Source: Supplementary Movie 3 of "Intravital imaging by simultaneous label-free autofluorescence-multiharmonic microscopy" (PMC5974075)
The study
The authors build a label-free multiphoton microscope that collects four signals at once from one excitation band (1110 ± 30 nm, 14 mW at the sample) and use it on surgically exposed mammary tissue of living, isoflurane-anaesthetised female rats with NMU-induced mammary tumours.

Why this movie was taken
It tests whether cells in the circulation can be followed without any label. The site is a blood vessel branch bordering a developing tumour cell cluster. Nothing is stained. Green: second harmonic (collagen fibres). Magenta: third harmonic (optical interfaces; adipocyte boundaries and leukocytes are strong). Yellow: two-photon autofluorescence (FAD; also seen in red blood cells). Cyan: three-photon autofluorescence (NADH; also adipocyte content). Single overlay panel, no printed clock or scale bar. Recorded at 0.5 frames per second (2 s per frame) for 27 min, played at 30 frames per second; about half of the file's frames appear to be repeats. The typical field is about 0.4 mm wide, but the exact scale of this movie is not given.

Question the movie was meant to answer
Can single cells in the vessel be seen without labels, and how do they move, if at all, relative to the vessel wall and surrounding tissue over time?

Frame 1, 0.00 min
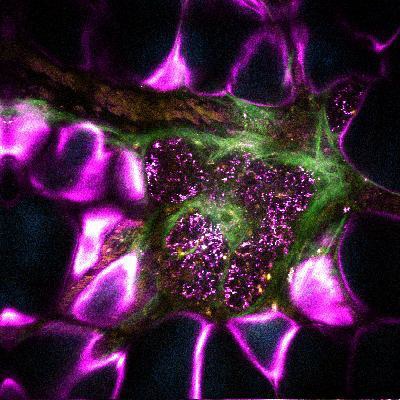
This is the fat pad of a living rat's mammary gland, where blood vessels run between adipocytes and around a growing tumour cell cluster. Adipocytes fill most of the tissue, their edges outlined by third harmonic and their lipid interiors faint in NADH-channel autofluorescence. Among them sits the lobed cluster, its cells packed with third-harmonic puncta, probably lipid droplets or other vesicles. Collagen, reported by second harmonic, wraps the lobes and runs between them, so the cluster is still enclosed by stroma, at least in this optical plane.

Vessels supply this tissue and give leukocytes their route into it. A wide vessel passes along one flank of the cluster, and a narrower channel squeezes between adipocytes on another. Both carry the two-photon autofluorescence expected of red blood cells. That signal is streaked rather than resolved into discs, probably because the red cells move while the beam scans them, which would mean blood is flowing; one frame cannot prove it.

I cannot yet pick out a leukocyte with confidence. Leukocytes normally slow, roll, adhere and crawl along activated endothelium before leaving the vessel, so the test is whether any cell stays visible against the faster blood and shifts along the wall.

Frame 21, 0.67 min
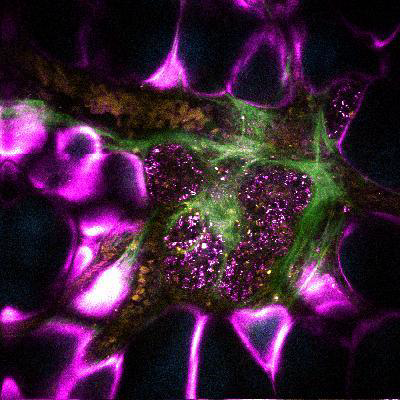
Blood is moving through the wide vessel. Its red-cell autofluorescence rearranges between successive frames from 0.33 to 0.60 min, while the vessel walls and neighbouring adipocytes hold still, which supports the earlier inference of flow. Before that the tissue itself was moving, so the first 20 s say less about flow. By the end the streaks have become coarser clumps, perhaps because the red cells are slower or aggregated, or because a different depth of the lumen is in view.

Between 0.60 and 0.67 min the optical plane jumps through the tissue, so the abrupt changes in adipocyte outlines, tumour lobes and collagen are not cell remodelling: all of them change together, far too fast for cells to migrate or matrix to be rebuilt. Tissue settling or refocusing could cause this. The new plane exposes more of a red-cell-filled channel between adipocytes and the cluster, with clumps resolved inside it, so blood runs close along this flank too. Collagen still borders the lobes.

No leukocyte is yet distinguishable, adherent or crawling.

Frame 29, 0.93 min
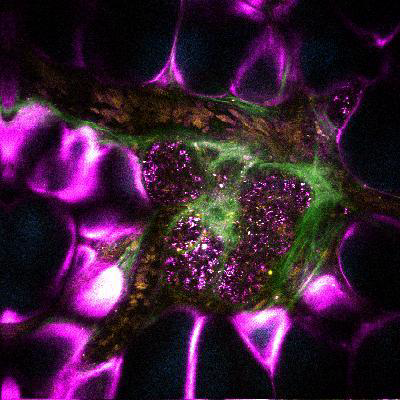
The red cells in the wide vessel now appear to travel as loose aggregates separated by darker, probably plasma-filled gaps. With the plane nearly steady since about 0.77 min, their autofluorescent clumps changed from compact and scalloped to elongated, slanted patches while the adipocytes and tumour lobes kept their outlines. Depth change alone therefore explains the clumping less well. At the typical field size, many patches exceed a single rat red cell (about 6–7 µm), fitting the aggregation that low shear permits in slow venous flow; the slant is probably added by cells moving during the scan. Flow speed and direction remain unmeasured.

The settled plane also cuts beneath collagen that had partly covered the lumen, so the red-cell-filled space now runs along the cluster's whole flank toward the branch beyond it. Collagen still separates blood from tumour. The narrower channel also contains clumps, and no leukocyte is identifiable in either vessel.

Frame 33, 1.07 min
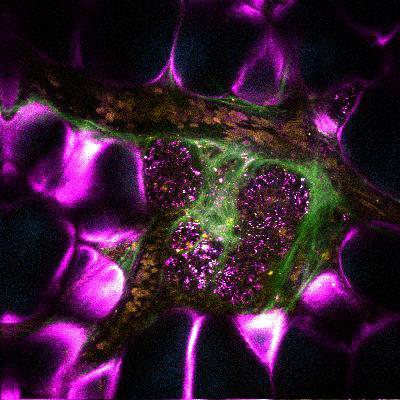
Blood still moves through both channels, but the red cells now look compact and rounded. Their autofluorescence was in slanted, stretched patches in the wide vessel until 1.00 min, then became scalloped clumps by 1.03 min and rounder ones by 1.07 min. Slower flow would distort the cells less during the scan, so flow may have eased. However, the change coincides with a second jump in the imaging plane, when adipocyte outlines, collagen and tumour lobes all shifted together, so a different depth in the lumen could also explain it. This weakens my earlier preference for aggregation over depth.

The new plane passes beneath a collagen strand that crossed the vessel near its branch, so the lumen now appears to continue into the branch, where streaks lie along its axis as expected for flow.

A strong third-harmonic body also appears beside the branch. It arrived with the plane jump, then stayed put, and is rather large for a leukocyte at the typical scale; it is probably the edge of an adipocyte.

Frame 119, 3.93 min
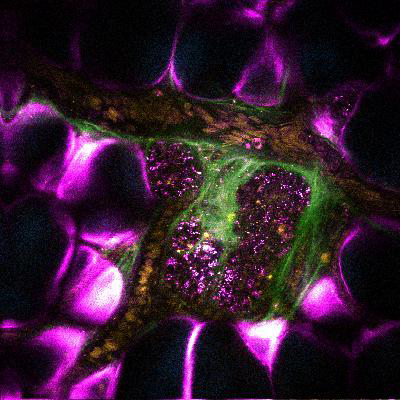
The wide vessel now holds the first good leukocyte candidate, and it arrives during this interval. A ring-like, granular body with strong third harmonic, about 10 µm across at the typical scale, is absent at 3.33 min and lodged against the tumour-facing wall at 3.40 min, touching a smaller body that has sat there since about 1.07 min. The smaller body, the collagen and the adipocyte outlines hold nearly still across that step, so capture from the stream explains the arrival better than a change of plane. It then stays within about 3 µm until 3.93 min while red cells rearrange beside it, as firm adhesion to endothelium would produce; crawling is not yet evident. Third harmonic is known to reflect leukocyte granularity (PMC5109028), which fits. Another small body has kept its place on the adipocyte-facing wall since about 1.07 min.

In the narrower channel, red cells went from a loose cluster to a stacked column between about 2.0 and 3.5 min, thinner still by 3.93 min. Blood therefore still moves, but the adjoining adipocyte section changes too, so drift toward the lumen's edge may contribute. In the wide vessel, red cells clump near 2.1 and 3.1 min, just when the tissue is displaced.

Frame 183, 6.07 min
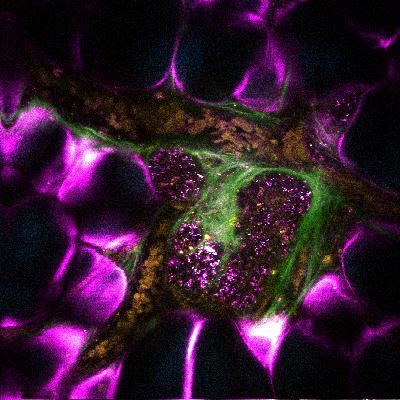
The adherent leukocyte candidate crawls along the wall and then lets go. It holds its place until about 4.07 min, advances roughly 10 µm toward the branch by 4.60 min (about 0.3 µm/s at the typical scale), moves several micrometres more in the next 8 s, is last seen at 4.73 min and is gone at 4.80 min. Neighbouring outlines change little during its loss, so detachment into the stream is likelier than a plane change; I see no sign that it crossed the wall. Its pace fits crawling far better than ordinary rolling, measured at 55–64 µm/s in mouse muscle venules (PMC3603207). The smaller companion did not follow: it kept its place until 4.47 min and was absent from 4.53 min, so these were two separate bodies.

Red cells stay streaked until about 5.80 min, then become scalloped clumps by 6.07 min, again with a tissue shift, so slower flow and a new depth remain inseparable. In the narrower channel, the red-cell stream thins near 4.63 min and is fuller by 5.37 min, so the earlier narrowing was a fluctuation. The strong body beside the branch fades with the shift, supporting an adipocyte edge.

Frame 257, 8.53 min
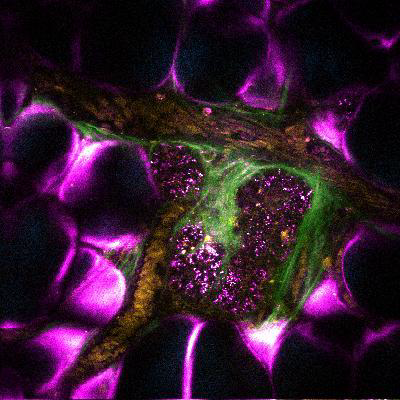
The wide vessel has caught another leukocyte candidate on its adipocyte-facing side. A compact, ring-like body, about 9 µm across at the typical scale, is absent at 8.27 min, appears at 8.33 min and stays within a micrometre or two from 8.40 to 8.53 min while red cells stream past. A brief tether or arrest would do this; the plane shifts slightly at the end of this period, but the cell keeps its place. A smaller third-harmonic body, about 5 µm across, appears beside the branch between 8.47 and 8.53 min. Upstream, the small body on the adipocyte-facing wall has not moved since about 1.07 min; firm adhesion would hold it there, though a resident cell of the vessel wall would look the same.

Red cells were streaked along the vessel axis from 6.47 to 7.70 min, clumped from about 7.87 to 8.13 min, then streaked again. The clumping came with a displacement of the wall and collagen, so flow and depth remain inseparable. In the narrower channel, red cells near 6.90 min gave way to a fuller column by 8.53 min. In the larger tumour lobe, one autofluorescent body near the collagen-lined edge looks brighter by 8.53 min, perhaps through drift of the plane.

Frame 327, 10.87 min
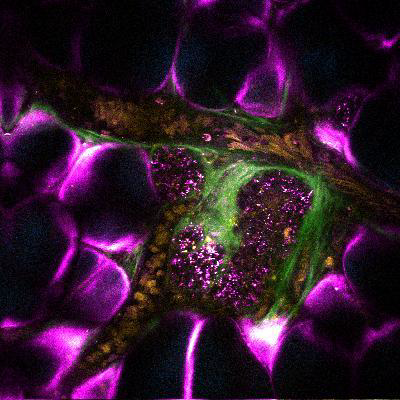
The compact leukocyte candidate rolls slowly along the wide vessel toward the branch. It lets go after 8.60 min, advances in unequal steps of a few to about 12 µm per 4 s, covers about 55 µm by 9.13 min, reaches the branch at 9.20 min and is gone at 9.27 min. The mean, about 1.7 µm/s at the typical scale, is slower than the 4.6–7.3 µm/s of slow rolling in inflamed mouse mesenteric veins (PMC3919751), so repeated tethering and release is probable. It also gives the direction of flow.

The smaller body beside the branch slides about 8 µm after its arrival, then stays put from about 8.93 min and is gone by 10.60 min, an attachment of roughly two minutes; at about 5 µm it could be part of a leukocyte or a platelet clump. The upstream wall body holds its place throughout. Another ring-like candidate appears at 10.87 min, just as the plane shifts, so whether it is attached is unclear.

In the narrower channel, the packed red-cell column loosens by 10.87 min into separate clumps near single-cell size, probably a sparser or slower stream. Red cells in the wide vessel clump near 9.8 and 10.87 min, when wall and collagen shift; the recurring tissue motion may be breathing.

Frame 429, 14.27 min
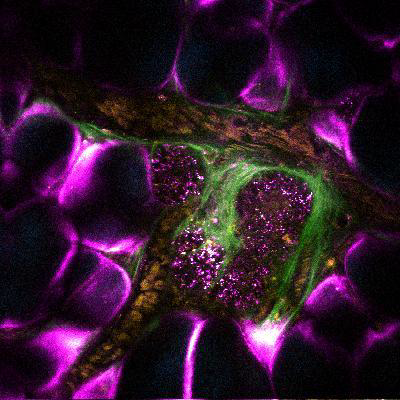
Blood keeps passing two small bodies parked on the wide vessel's walls, while the latest ring-like leukocyte candidate moves on. It advances about 35 µm toward the branch between 10.87 and 11.13 min, near 2 µm/s at the typical scale, which fits slow rolling. It is seen only while the tissue is displaced and vanishes at 11.20 min as the outlines return, so it may have left the plane rather than the wall. The adipocyte-facing body stays through 14.27 min, about 13 min in place, and a flatter third-harmonic body stays against the opposite, collagen-lined wall. Such persistence without crawling increasingly allows for resident endothelial or perivascular cells.

Red cells are mostly streaked from 11.43 to 13.70 min, but clump briefly near 12.9 and 13.4 min and again by 14.27 min, often when wall and collagen are displaced. In the narrower channel they repack repeatedly, and by 14.27 min some lie stacked crosswise, possibly as rouleaux in slow flow. Adipocyte outlines change near 13.7 min and largely return, so this is tissue movement rather than remodelling.

A small third-harmonic body, absent at 12.87 min, lies in the collagen between the lobes from 13.00 min and stays put through 14.20 min, possibly a stromal immune cell brought into view by migration or drift.

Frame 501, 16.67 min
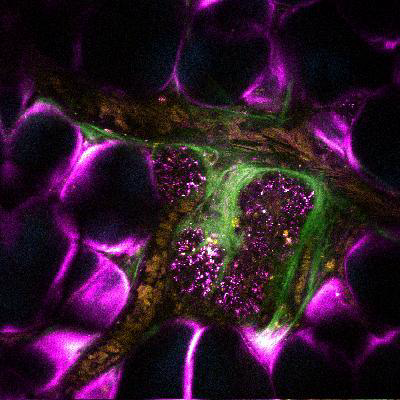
Blood in the narrower channel cycles through another filling. The red cells form a thin, notched column at 14.67 min, broaden and pack from 15.07 to 16.27 min, then separate into uneven clumps by 16.67 min. Such repacking is typical of small vessels, where red-cell supply and speed fluctuate, but it cannot be read as a change in vessel calibre. The neighbouring adipocyte shows that the plane moves too: third harmonic fills its interior at 15.07, 15.47 and 16.67 min and retreats between, probably as the plane grazes its curved surface. The full column persists on both sides of that shift, so depth alone does not explain the filling.

In the wide vessel, red cells streak along the axis toward the branch while both wall bodies hold their places. The adipocyte-facing one has now stayed more than 15 min without crawling, so a resident wall cell is at least as plausible as an adherent leukocyte. The small stromal body between the lobes is no longer visible after about 14.3 min, through movement or depth.

Inside the larger tumour lobe a spot bright in several signals has appeared. It is clear by about 15 min and roughly 4 µm across at 15.7 min, larger than most of the surrounding puncta; its nature is not yet evident.

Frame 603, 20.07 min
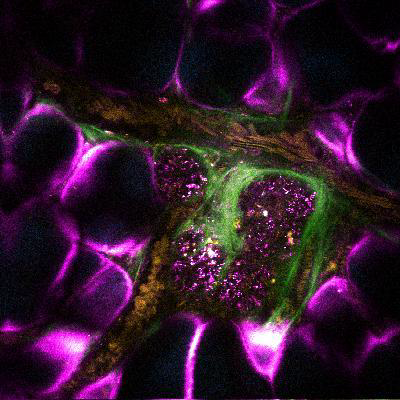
The wide vessel gains a new leukocyte candidate at its upstream end, on the adipocyte-facing side, and this one crawls. A rounded, granular body, roughly 10–15 µm across at the typical scale, enters view by about 18.0 min and is clear by 18.3 min. It creeps about 10 µm downstream and into the lumen's profile by 20.07 min, near 6 µm/min, while red cells nearby rearrange. That is far too slow for a cell carried by blood, so adhesion with crawling fits, although brief plane shifts recur and I did not see it arrest. The two smaller wall bodies have not moved; the adipocyte-facing one has now stayed for about 19 min, so a resident wall cell looks increasingly likely.

In the narrower channel, the red-cell column breaks by 18.93 min into rounded clumps separated by dark, probably plasma-filled gaps, then repacks by 20.07 min. The adjoining adipocyte's outline barely changes as the column breaks up, so fluctuating red-cell supply explains this better than depth.

The bright spot inside the larger tumour lobe persists and grows slightly, to about 5–6 µm. It holds its place through repeated plane shifts, so it is a real local change in the lobe rather than a passing cell. Collagen shows no clear remodelling.

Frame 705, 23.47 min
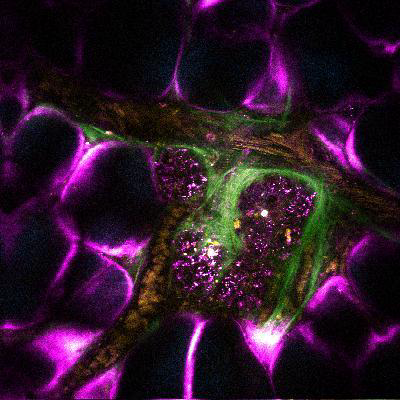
The upstream leukocyte candidate leaves its place and travels along the wide vessel. Between 20.13 and 20.20 min it, or a similar cell, jumps nearly 20 µm downstream, pauses for about half a minute, then moves about 55–60 µm with the stream by 21.93 min, averaging 0.8 µm/s at the typical scale. That stop-and-go pace fits tethering and slow rolling; the signal is faint in places, so one identity is probable rather than certain. A compact, ring-like body about 9 µm across behaves similarly near the tumour-facing wall: it advances about 35 µm in 16–20 s from 23.00 min, near 2 µm/s, then almost stops short of the branch by 23.33–23.47 min. Slowing from rolling to near-arrest would produce this.

In the narrower channel, the packed red-cell column loosens by 21.77 min, is sparsest around 22.3–22.9 min with dark, probably plasma-filled gaps, then packs again by 23.47 min. Adjoining tissue looks much alike at full and sparse times, so fluctuating supply explains this better than depth. Both long-lived wall bodies remain.

Inside the tumour cluster, the larger-lobe spot grows to nearly 8 µm, and a second area, among dense puncta in a neighbouring lobe, intensifies from about 20.8 min. In other tissues repeated multiphoton scanning produces growing luminescent spots (PMC4208781), so photodamage is a serious possibility.

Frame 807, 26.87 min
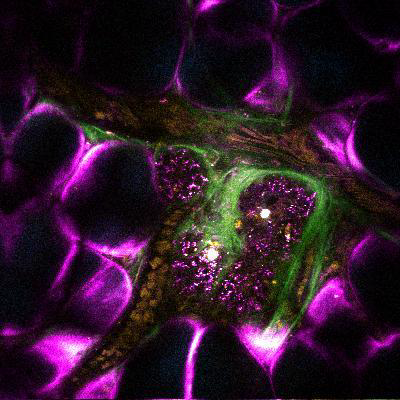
The leukocyte candidate near the tumour-facing wall has almost arrested. It shifts only a few micrometres from 23.47 to about 23.87 min while red cells stream past, then is lost by 24.00 min. A ring-like body seen near the branch at 24.00 min lies over 50 µm downstream; if it is the same cell it covered that in 8 s or less, so it would have detached and been carried off, but a second cell in passing is as likely. The adipocyte-facing wall body is still in place after more than 25 min, so it is probably resident.

In the narrower channel, red cells thin into clumps near 24.03 min, when the plane also shifts, are loosest at 25.17 min and pack more closely by 26.30 min beside a similar adipocyte outline, so supply still fluctuates. By 26.87 min they separate into near-single-cell units.

Inside the tumour cluster both bright areas keep growing, and the larger-lobe spot reaches about 10 µm. Steady growth at fixed sites fits accumulating photodamage, but a dying cell could look similar. Over the whole recording, leukocyte candidates attach, crawl or roll along the wall; I saw none cross it, and collagen shows no clear remodelling.

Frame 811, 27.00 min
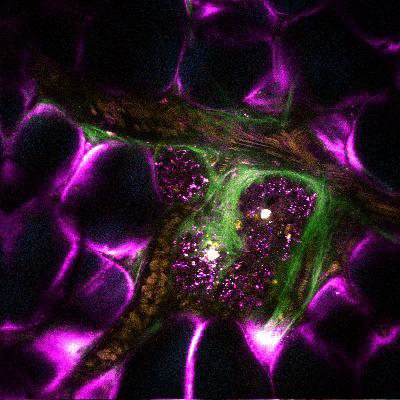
Blood in the narrower channel is still moving, but slowly enough to show near-single red cells. The loose clumps fill in within a few seconds, and by 27.00 min rounded cells crowd along both edges of a small dark, probably plasma-filled gap. Cells I cannot match from one frame to the next must have shifted. Yet a red cell takes only about 35 ms to scan, if scanning fills the 2 s frame and the field is typical, so their undistorted outlines suggest no more than roughly 100 µm/s. The adjoining adipocyte's interior dims as the plane shifts slightly, so depth may contribute to the regrouping.

In the wide vessel, red cells near the branch lose and regain fine axial streaks, while coarser patches appear upstream. Some there carry faint third harmonic, but one sighting cannot distinguish a leukocyte from red cells. Both wall bodies keep their places as blood passes, the adipocyte-facing one for nearly 26 min, still without crawling. The two bright areas inside the tumour cluster persist unchanged over these last seconds.

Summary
Blood supplies this tumour-bearing fat pad through a wide vessel along the collagen-wrapped cluster and a narrower channel beside adipocytes. Red cells, seen by their autofluorescence, rearranged between frames throughout, alternating between axial streaks and clumps. The clumping mostly coincided with brief, recurring tissue displacements, so it cannot be read simply as slower flow. In the narrower channel, red cells repeatedly thinned and repacked (e.g. 14.67–16.67 and 20.63–23.47 min), probably through fluctuating supply.

Leukocyte candidates in the wide vessel were mostly transient. One lodged at the tumour-facing wall between 3.33 and 3.40 min, held, crawled about 10 µm from 4.07 to 4.60 min and was gone by 4.80 min. Another paused at 8.40–8.60 min, then rolled in steps to the branch by 9.20 min at about 1.7 µm/s. Others moved similarly (10.87–11.13, 20.7–21.9 and 23.0–23.3 min), the last nearly stopping until about 23.87 min. Two wall bodies stayed put and may be resident.

Collagen showed no clear remodelling, but two spots inside the tumour lobes became intense and grew.

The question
Yes, within limits. Single cells are visible without labels: ring-like third-harmonic bodies stand out at or near the wall (3.40–4.73, 8.33–9.20 and 23.0–23.87 min), and near-single red cells appear in the narrower channel (10.87, 27.00 min). Relative to the wall they show arrest lasting seconds to minutes, crawling (about 0.3 µm/s at 4.07–4.60 min; about 0.1 µm/s at 18.3–20.07 min), and stop-and-go rolling at roughly 0.8–2 µm/s toward the branch. The adipocyte-facing body stays nearly 26 min. Red cells move too fast to match between frames, so their speed is unmeasured. Identity rests on size and third harmonic alone; plane shifts can mimic arrival or loss, and speeds assume a 0.4 mm field. I saw no wall crossing.

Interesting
1. Two spots inside the tumour lobes become intense in several channels. The larger-lobe one is absent at 13.3 min, clear by about 15 min, about 5–6 µm across at 20.07 min and about 10 µm at 27.00 min; the other intensifies from about 20.8 min. Growth is clear; cause is not. Local photodamage seems likeliest: in other tissues, spots that multiply and enlarge under repeated multiphoton scanning, beginning in lipid-rich material, mark it (PMC4208781). A dying cell is possible. Vary power and dwell time, take emission spectra, then stain for cell death at the site.

2. Red-cell supply to the narrower channel fluctuates, sometimes beside a nearly unchanged adipocyte outline. Unstable perfusion could make oxygenation intermittent. I am moderately confident in the fluctuation, but not in any oxygen effect. Fast line scans with depth stacks, a plasma dye and an oxygen probe would test it, across anaesthetic depths.

3. Long-stationary wall bodies coexist with cells that arrest, crawl and roll. The stationary ones may be endothelial or perivascular cells rather than adherent leukocytes; confidence is low to moderate. The mobile ones move more slowly than slow rolling at 4.6–7.3 µm/s in inflamed mouse veins (PMC3919751), which might reflect low shear or strong adhesion. CD45 and endothelial or pericyte antibodies in the same field, or selectin and integrin blockade, would separate these.

